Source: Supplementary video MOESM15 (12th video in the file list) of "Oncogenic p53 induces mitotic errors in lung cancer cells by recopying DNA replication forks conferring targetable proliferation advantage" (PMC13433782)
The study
The authors compare human H1975 lung cancer cells, which carry the p53 mutation R273H, with matched cells in which p53 is depleted by shRNA (shp53). They study DNA replication and cell division, and film cells treated with vehicle, an ATM kinase inhibitor, a Chk1 kinase inhibitor, or both.

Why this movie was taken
It is the p53-depleted, ATM inhibitor alone condition (label: "H1975 shp53 + ATMi"). The inhibitor is KU-60019, 1 µM in the figure legend; the legend says cells were treated for 24 h and then filmed. Cells stably express GFP-tagged histone H2B (green), which marks chromatin. Left panel: green channel alone; right panel: the same field with green over what looks like a transmitted-light image. Spinning disc microscope; the legend gives 5 min per image, but the methods also mention 3 min. 57 frames; no clock or scale bar is seen in the frames supplied.

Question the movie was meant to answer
How do p53-depleted cells behave over time under ATM inhibition, in interphase, in division and in survival?

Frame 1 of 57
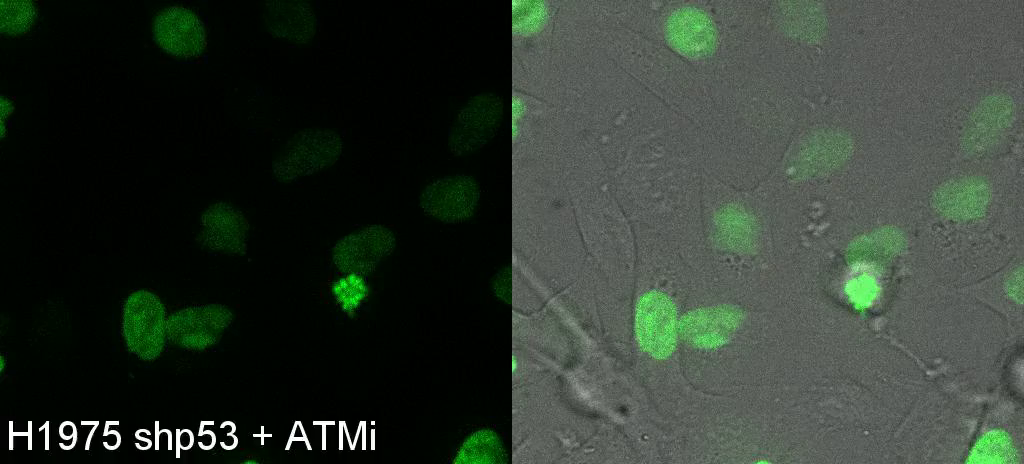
These H1975 lung cancer cells have lost most of their mutant p53 to shRNA and have spent about 24 h with their ATM kinase inhibited. ATM normally responds to DNA double-strand breaks, activating Chk2 and other targets to promote repair and delay the cycle. ATR and Chk1 watch stalled replication forks and restrain entry into mitosis, and that arm has not been drugged here. The movie therefore asks whether cells lacking ATM activity and mutant p53 can still replicate, divide and survive.

Most cells are in interphase: H2B-GFP fills smooth, oval nuclei with diffuse chromatin, and the cells lie flat and spread. Nuclei differ widely in brightness, probably reflecting uneven reporter expression and focal height more than DNA content. One nucleus has an angular, notched outline, but a single frame cannot say whether that is damage or ordinary deformation.

One cell beside an interphase nucleus has rounded up and packed its chromatin into a small, intense, knobbly rosette. That fits prometaphase, or a metaphase plate seen end-on, with chromosome arms projecting outward. Apoptotic condensation also gives bright, compact chromatin, so what tells them apart is whether this mass now separates into two sets or breaks into smooth globules.

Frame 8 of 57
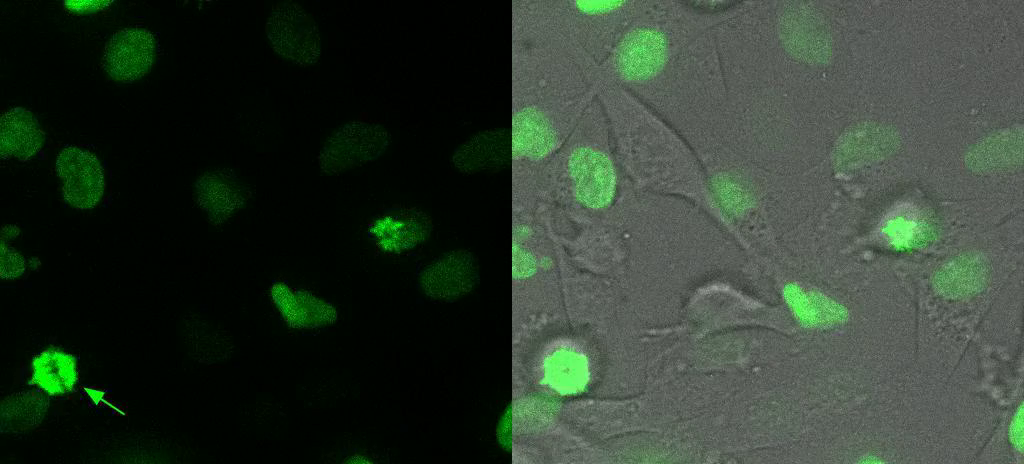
An ATM-inhibited, p53-depleted cell now enters mitosis. The arrowed nucleus first showed coarse, condensing chromatin around dark, probably nucleolar gaps; by the next image it had resolved into separate chromosomes in a rounded cell, and it now forms a rosette around a clearer centre. That ring is typical of prometaphase, when chromosomes gather around the forming spindle. Normal ATM activity and mutant p53 levels are therefore not essential for this cell to enter mitosis.

A neighbouring cell with little or no H2B-GFP had just gone through a similar cycle: it rounded into a sphere, gave rise to two bodies, and these have begun to flatten and spread, so it probably divided within a few images.

The first rounded cell has not progressed: its chromosomes stay condensed with arms projecting, neither separating nor breaking into smooth globules. This favours mitosis over apoptosis and, at the nominal 5 min per image, means at least 35 min without anaphase, probably held by the spindle checkpoint.

An interphase cell has a lobed nucleus with small satellite bodies resembling micronuclei, perhaps from earlier missegregation, though its division was not seen. Another nucleus bends sharply, probably squeezed as its cell migrates.

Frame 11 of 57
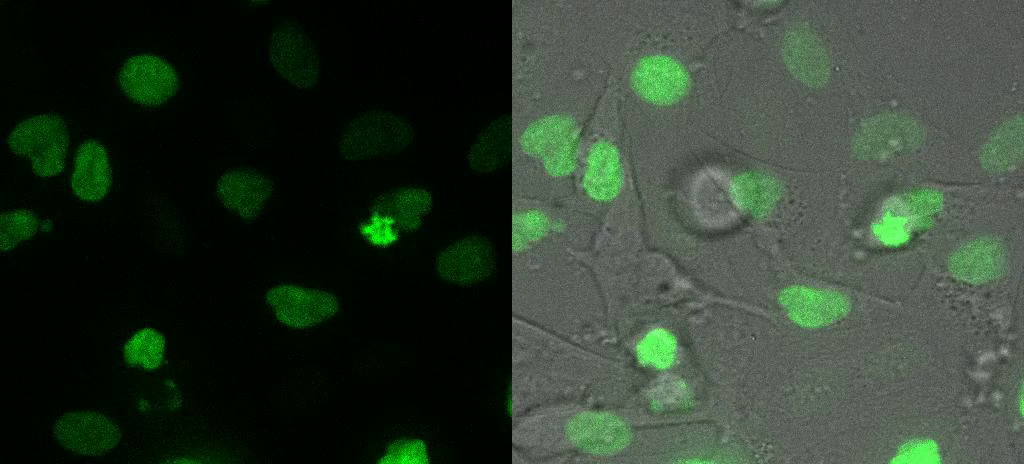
The arrowed cell passes the spindle checkpoint and segregates its chromosomes: within one image a second chromatin mass appears beside the ring, and by the next both sets are plain, one ring-like, the other a curved bar seen edge-on. Since anaphase came so fast, the earlier ring was probably a metaphase plate viewed end-on, not prometaphase.

The daughters then look unequal. One chromatin mass stays compact and smoother, as in telophase, while the other is reduced to faint spots in a granular, rounded body. The second set had also looked faint at anaphase and bright one image later, so the rounded daughters are probably moving through the focal plane; early death is possible but less likely.

The long-arrested cell still holds condensed, unseparated chromosomes after a nominal 50 min, so the delay is not shared by every division. The sharply bent nucleus has relaxed into a bean shape, supporting reversible squeezing. A cell without visible H2B-GFP also rounds up; without a chromatin signal, mitosis and detachment look alike.

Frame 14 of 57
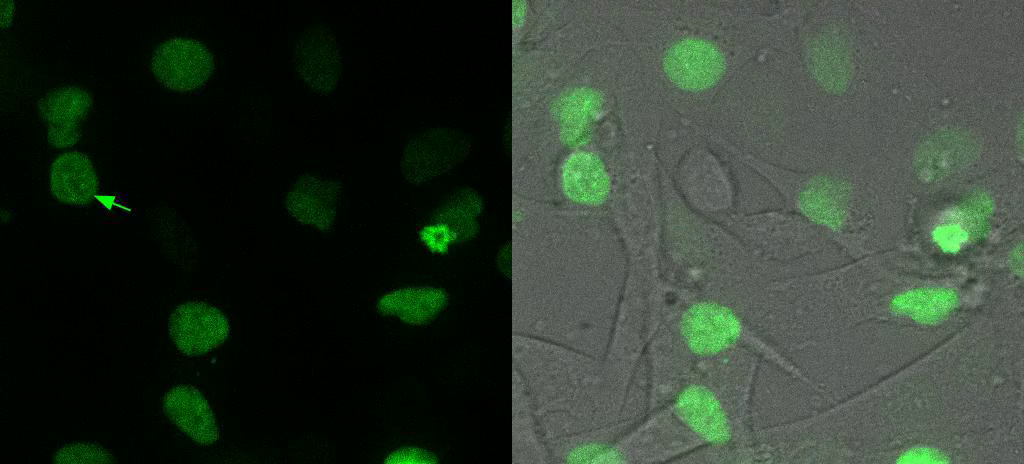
The dividing cell finishes mitosis with both daughters in view and looking alive. Two compact chromatin masses lie side by side, then move apart and swell into smooth nuclei nearly as large as their neighbours, as expected when chromatin decondenses and the nuclear envelope re-forms and imports protein. Completing this within a nominal 10 min is quick, so the true frame interval may be longer. A tiny H2B-GFP speck near one daughter could be a lost chromatin fragment or debris.

The rounded cell without visible H2B-GFP gives rise to what look like two bodies that flatten and spread, so it probably divided too.

The long-arrested cell still holds a ring of chromosomes with radial arms, unseparated after a nominal 65 min. Its neighbours' success suggests a defect particular to this cell. The newly arrowed nucleus has rounded and looks mottled, possibly early prophase, but it has not clearly condensed.

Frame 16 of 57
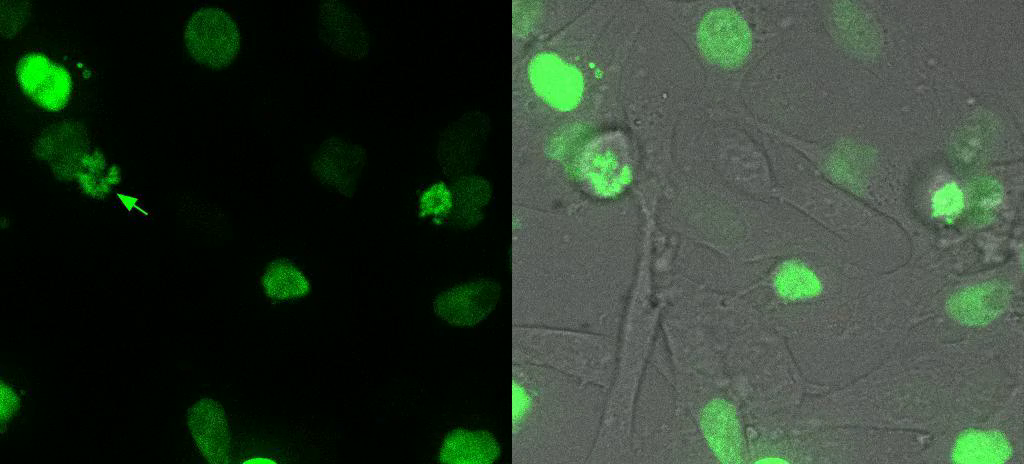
A second ATM-inhibited, p53-depleted cell commits to mitosis. The arrowed nucleus keeps a smooth outline for one more image, then its H2B-GFP chromatin resolves into coarse chromosome clumps around dark gaps inside a rounded cell. This fits prometaphase, with the nuclear envelope probably just broken down and the spindle capturing kinetochores, and supports my guess that the rounded nucleus was preparing to divide. The lobed neighbour stays in interphase.

The two daughters of the earlier division survive and move apart; one nucleus becomes compact and angular and the other elongates, probably as the cells spread and crawl.

The long-arrested cell still has not separated its chromosomes after a nominal 75 min, and small chromatin pieces now sit just off the main mass. These may be unaligned chromosomes or early cohesion fatigue.

A very bright, bilobed nucleus, or two overlapping nuclei, has moved into the field with small H2B-GFP bodies beside it. They could be micronuclei or apoptotic fragments, and their origin was not filmed.

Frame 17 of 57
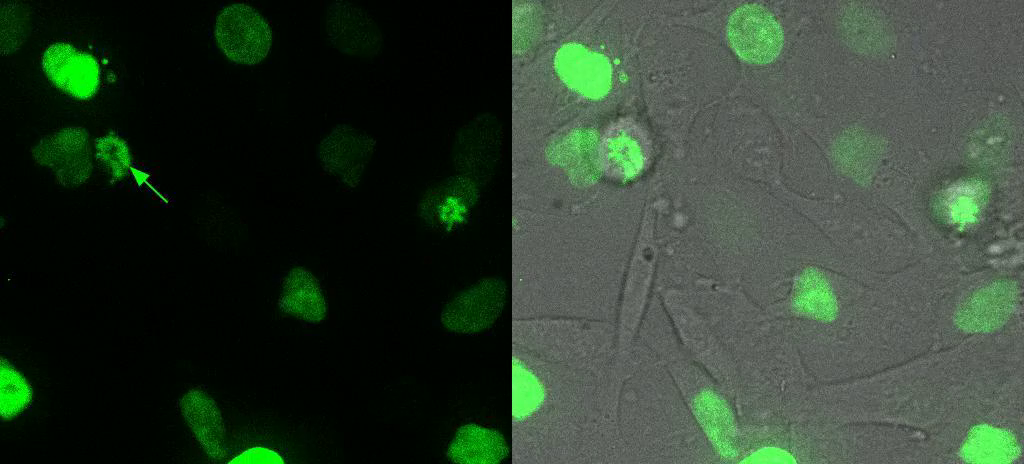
The second dividing cell gathers its scattered chromosomes around what is probably the growing spindle. Its H2B-GFP clumps have tightened within one image into a ring, open on one side, with arms pointing outward and a clear centre, as expected in prometaphase when kinetochores attach and motors move chromosomes toward the equator. A tilted early metaphase plate could look similar. The cell body is round and no second set has appeared, so anaphase has not begun. Its lobed neighbour, now clearly separate, keeps diffuse chromatin in a deeply notched interphase nucleus.

The long-arrested cell remains condensed and undivided after a nominal 80 min. Its mass looks smaller with arms still protruding, but a focus change or rotation could explain this, so I cannot call it compaction or death.

The small bodies keep their spacing from the very bright bilobed nucleus as it moves, which favours micronuclei in the same cell over loose debris, though apoptotic fragments remain possible.

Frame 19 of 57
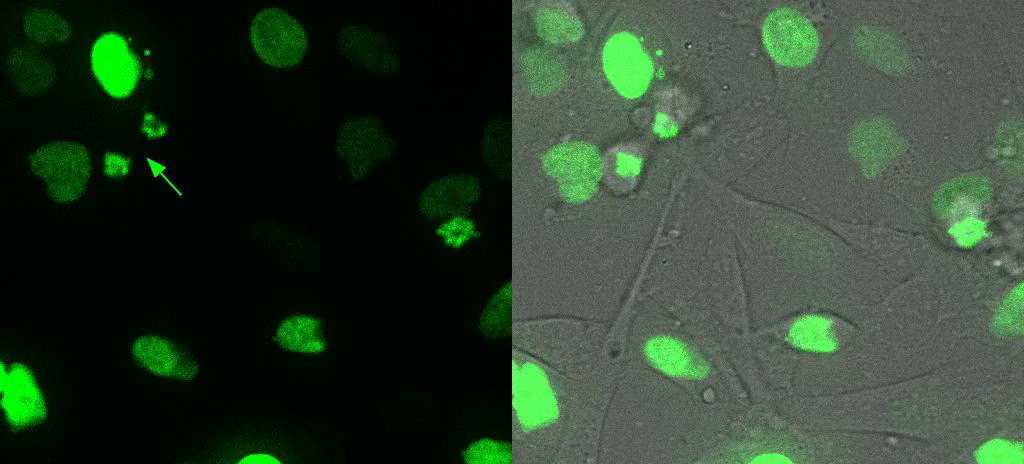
The second ATM-inhibited, p53-depleted cell completes chromosome alignment and divides. Its open ring first closes into a thick, tilted bar, a metaphase plate with arms still fringing it. By the next image, two compact H2B-GFP masses of similar size lie well apart in separate rounded bodies, so late anaphase or telophase and furrowing have been reached within one interval. The spindle checkpoint was therefore satisfied, and separase presumably cleaved cohesin. No chromatin bridge or lagging chromosome is visible between the sets, although one focal plane could miss a thin one.

The long-arrested cell again shows a broad, knobbly ring of chromosomes, unseparated after a nominal 90 min. Its earlier apparent shrinkage was thus probably rotation or focus, and it has neither exited mitosis nor fragmented.

The earlier daughters remain alive in interphase, one with a newly notched nucleus. The very bright bilobed nucleus now looks like a single smooth oval, favouring a folded nucleus over two, and its small satellite bodies persist.

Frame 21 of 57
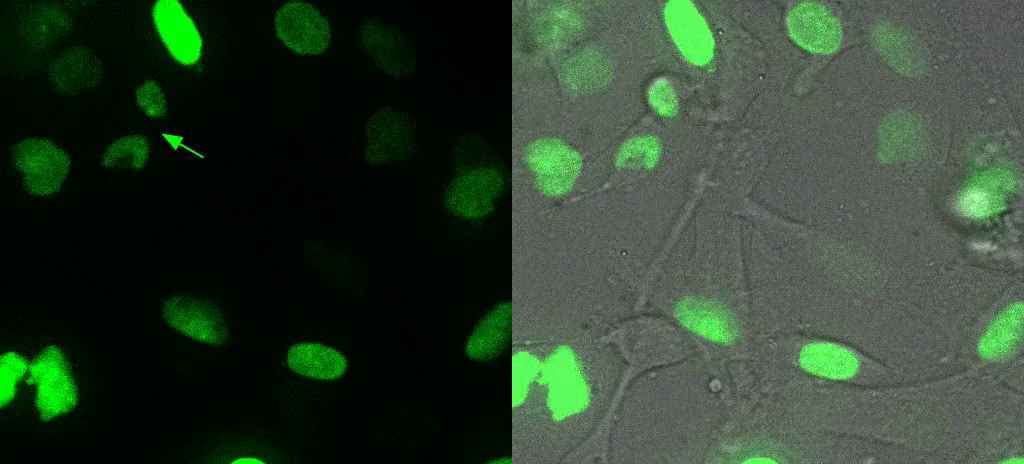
The second pair of daughters leaves mitosis and rebuilds interphase nuclei. Their compact H2B-GFP sets first loosen into C-shapes, then become dimmer, smoother and larger, one a small oval and the other a crescent, as condensin-driven compaction is reversed and nuclear envelopes probably re-form. The curve probably reflects the telophase chromosome disc bending around the spindle pole. The crescent's cell begins to flatten while its sister stays rounder, so both daughters survive so far without a visible bridge.

The long-arrested cell's condensed chromosomes draw close to the neighbouring nucleus, then are no longer visible, while a bright rounded body remains there. The chromosomes may have left focus or decondensed without dividing (slippage); neither anaphase nor fragmentation was seen.

The earlier daughter's notch smooths out, supporting reversible deformation. At the field edge, two very bright, irregular nuclei nearly touch; they may be sisters joined by chromatin, but saturation and overlap prevent a firm reading.

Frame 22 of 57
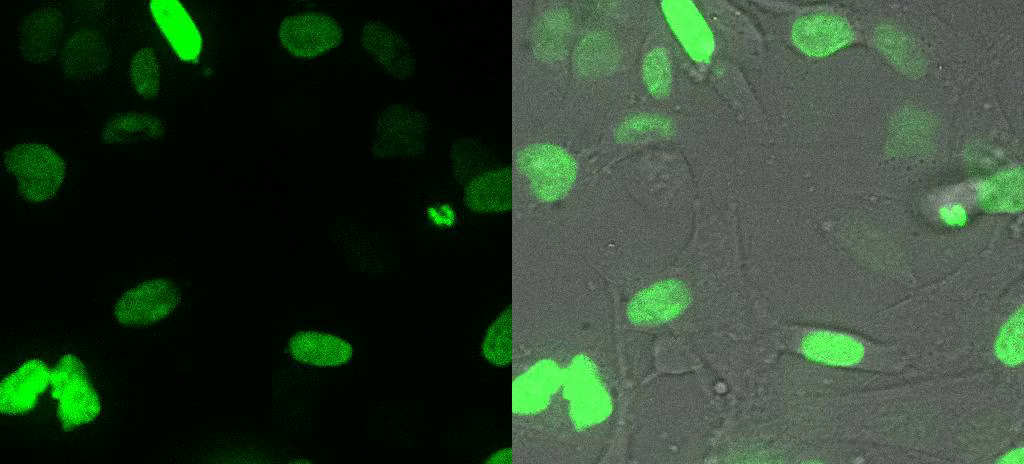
The ATM-inhibited cell that could not divide is still in mitosis. Condensed H2B-GFP chromosomes reappear inside its rounded body as a small, broken, knobbly ring, so my suggestion of slippage was wrong and they had most likely left the focal plane. The nominal arrest is now about 105 min. The mass looks smaller than the earlier broad ring, which could mean tighter compaction, chromosomes hidden out of focus or the start of death, but smooth apoptotic globules are not clear.

The second pair of daughters continues into G1: the compact nucleus lengthens into a smooth oval and the crescent opens into a broader bean as chromatin decondenses and the cells spread.

The very bright pair keeps its contact as it moves further into view, with a knobbly chromatin bud at the junction. Moving together favours a shared origin, either sisters joined by a bridge or one binucleate or multilobed cell, over chance overlap, but no division was filmed.

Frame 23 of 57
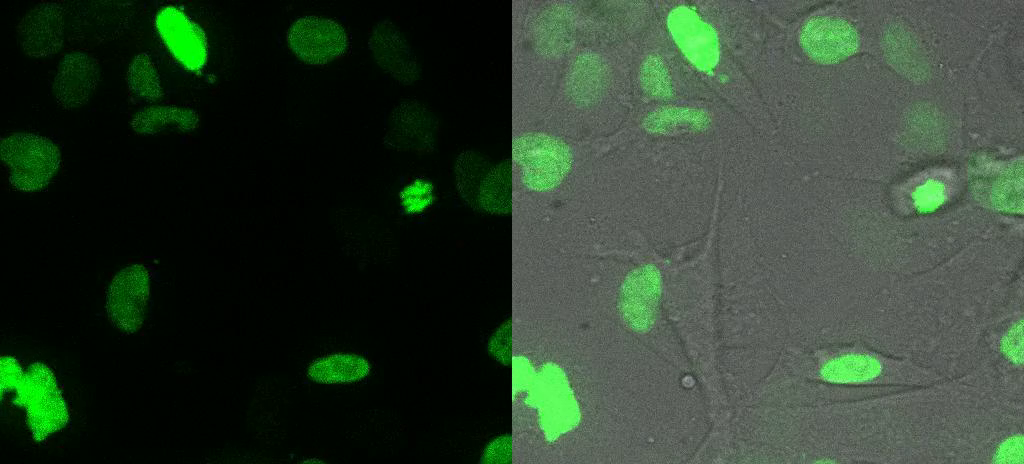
The long-arrested cell remains alive-looking and in mitosis after a nominal 110 min. Its H2B-GFP chromosomes form a broader, knobbly mass with stubby arms again, in an intact rounded body that now stands clear of the neighbouring nucleus. The small ring of the last image was therefore probably a tilted or partly focused view, not death. No second set has formed, so the spindle checkpoint is probably still holding back separase, perhaps because some kinetochores lack stable attachment.

The second pair of daughters stays in interphase: the bean-shaped nucleus lengthens and fills in, and its sister tapers, probably as their cells spread and crawl.

Another interphase nucleus swings upright and shows a shallow dent, with a tiny H2B-GFP speck off its tip. The speck could be a micronucleus or debris.

The very bright pair remains joined through a broad, lobed contact as it drifts out of the field. This continues to favour a shared origin, but cannot separate a chromatin bridge from one multilobed nucleus.

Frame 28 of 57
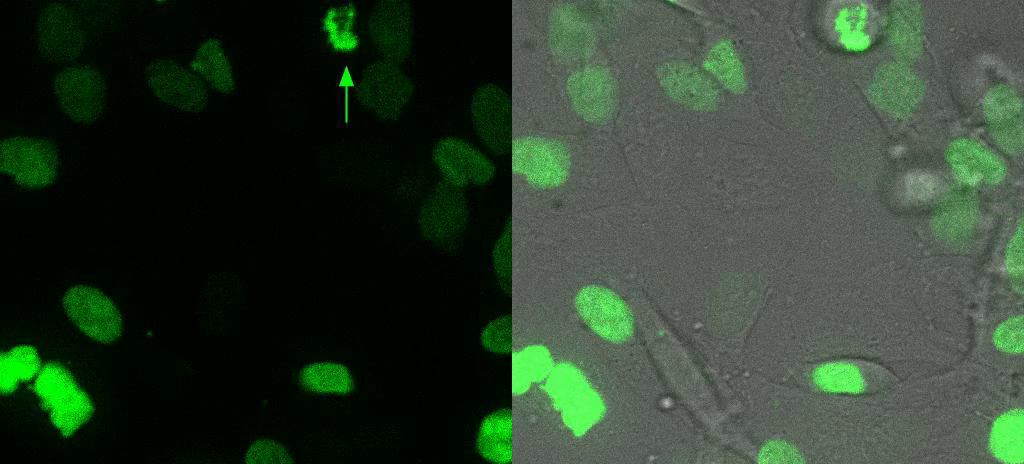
A third ATM-inhibited, p53-depleted cell enters mitosis. Its round nucleus first gathers H2B-GFP chromatin against the nuclear rim, typical of prophase. By the next image, discrete chromosomes scatter through a rounded cell, so the envelope has probably broken down; they now form a ragged, partly open ring as prometaphase spindle attachment presumably proceeds. The speed resembles the second division, so entry remains brisk without ATM activity.

The long-arrested cell still held condensed chromosomes at a nominal 130 min. Its outline became irregular and its chromatin patchier beside the neighbouring nuclei; now only a bright rounded body is visible there. Death or loss of focus could explain this, and since its chromosomes have reappeared before, neither death nor slippage is established.

The second pair of daughters stays in interphase, the bean-shaped nucleus filling out into an oval. The very bright pair now shows a narrow gap, which weakens my reading of a broad chromatin connection, though a thin bridge could be hidden.

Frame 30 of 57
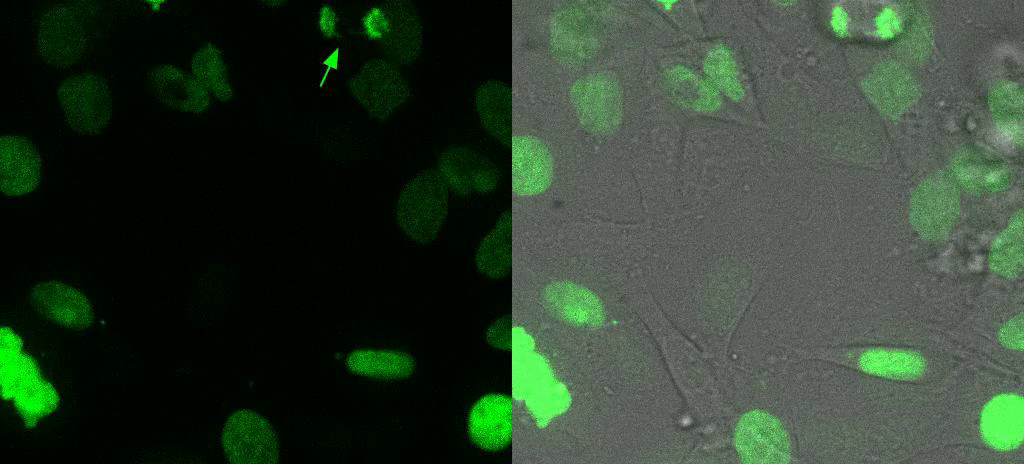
The third ATM-inhibited, p53-depleted cell satisfies the spindle checkpoint and enters anaphase. Its ragged ring first tightens into a thick, tilted plate, then two H2B-GFP sets lie well apart within one elongated cell, so cohesin has presumably been cleaved and the spindle has pulled the sisters poleward. A faint chromatin streak lies in the gap between the sets, weak but above background, which suggests a lagging fragment or thin bridge.

The long-arrested cell's condensed chromosomes remain out of sight among granular, irregular bodies. Similar bodies have lain beside this cell since a nominal 60 min, while its chromosomes were plainly intact, so they do not show that it has died; loss of focus, detachment and death all remain possible.

The very bright pair touches again along a knobbly contact, so the earlier gap does not show true separation. One interphase nucleus, a daughter of the first division, stretches into a rod as its cell crawls. A speck accompanies another moving nucleus, which fits a micronucleus or debris carried by that cell.

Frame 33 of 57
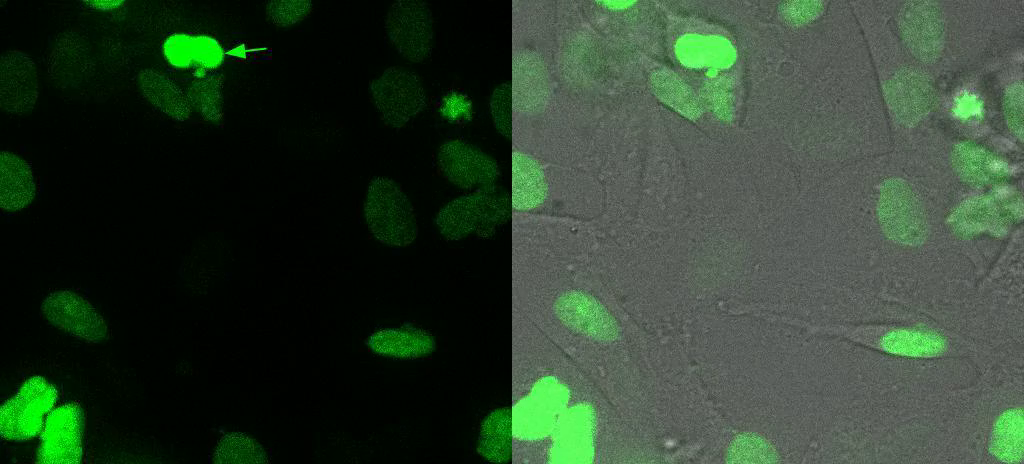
The third ATM-inhibited, p53-depleted division proceeds into mitotic exit. The chromatin set still in view bends into a dimmer C-shape, and a smooth oval nucleus then lies close by, probably that daughter with its chromatin decondensed and envelope re-formed. Its sister is not clearly traceable, so the possible lagging chromatin cannot be followed up.

A condensed, spiky H2B-GFP mass reappears in a rounded body near where the long-arrested cell was lost. No prophase preceded it there, so it is probably that cell, still arrested after a nominal 160 min; a different mitotic cell moving into view remains possible.

The arrowed cell, now back in full view, is probably the very bright cell with satellite bodies that entered the field about 90 min earlier and then hugged its edge. Its nucleus is again bilobed, with a small chromatin body beside it. A body that travels with the nucleus for this long is more likely a bud or micronucleus than loose debris, although only the tip stayed visible for a few images. The other very bright pair now shows a clear gap, favouring distinct nuclei. The speck beside the moving nucleus is lost, so it is less likely to be a lasting micronucleus.

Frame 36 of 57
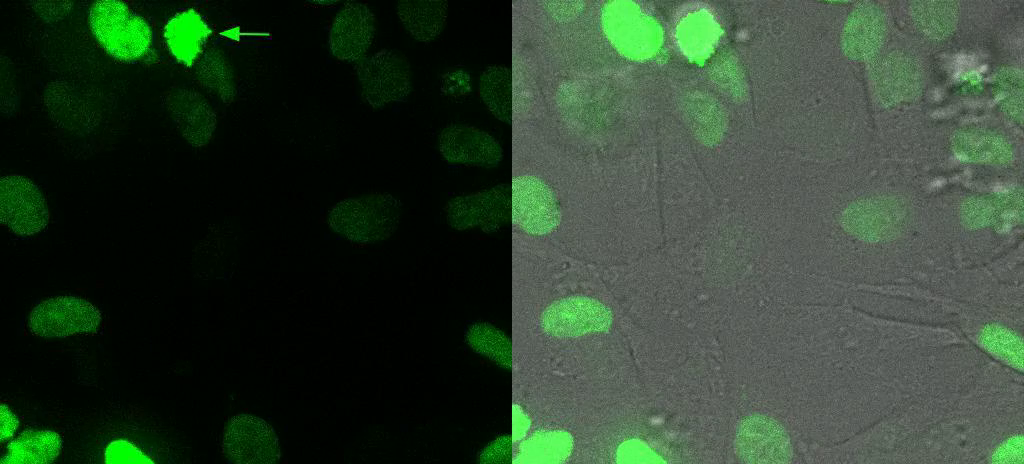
A fourth ATM-inhibited, p53-depleted cell enters mitosis, this time from an abnormal nucleus. The arrowed cell kept its bilobed shape and a small separate chromatin body for one more image. Its H2B-GFP chromatin then resolved into a ragged ring of condensed chromosomes in a rounded cell, and has now gathered into a compact mass with arms fringing it, probably late prometaphase or a tilted metaphase plate. The lobed shape therefore did not block entry. The small body is no longer separate; a micronucleus could have condensed and joined the main set, or be hidden.

The long-arrested cell, if this is the same one, fades from a spiky mass to a patchy cluster and then to dim specks within a rounded, granular body, with no anaphase or decondensed nucleus. Its chromosomes have dimmed and recovered before, and specks are what a thin optical slice through the edge of the set would show, so it is probably leaving focus again after a nominal 175 min. Death in mitosis is possible but is not shown by the dimming.

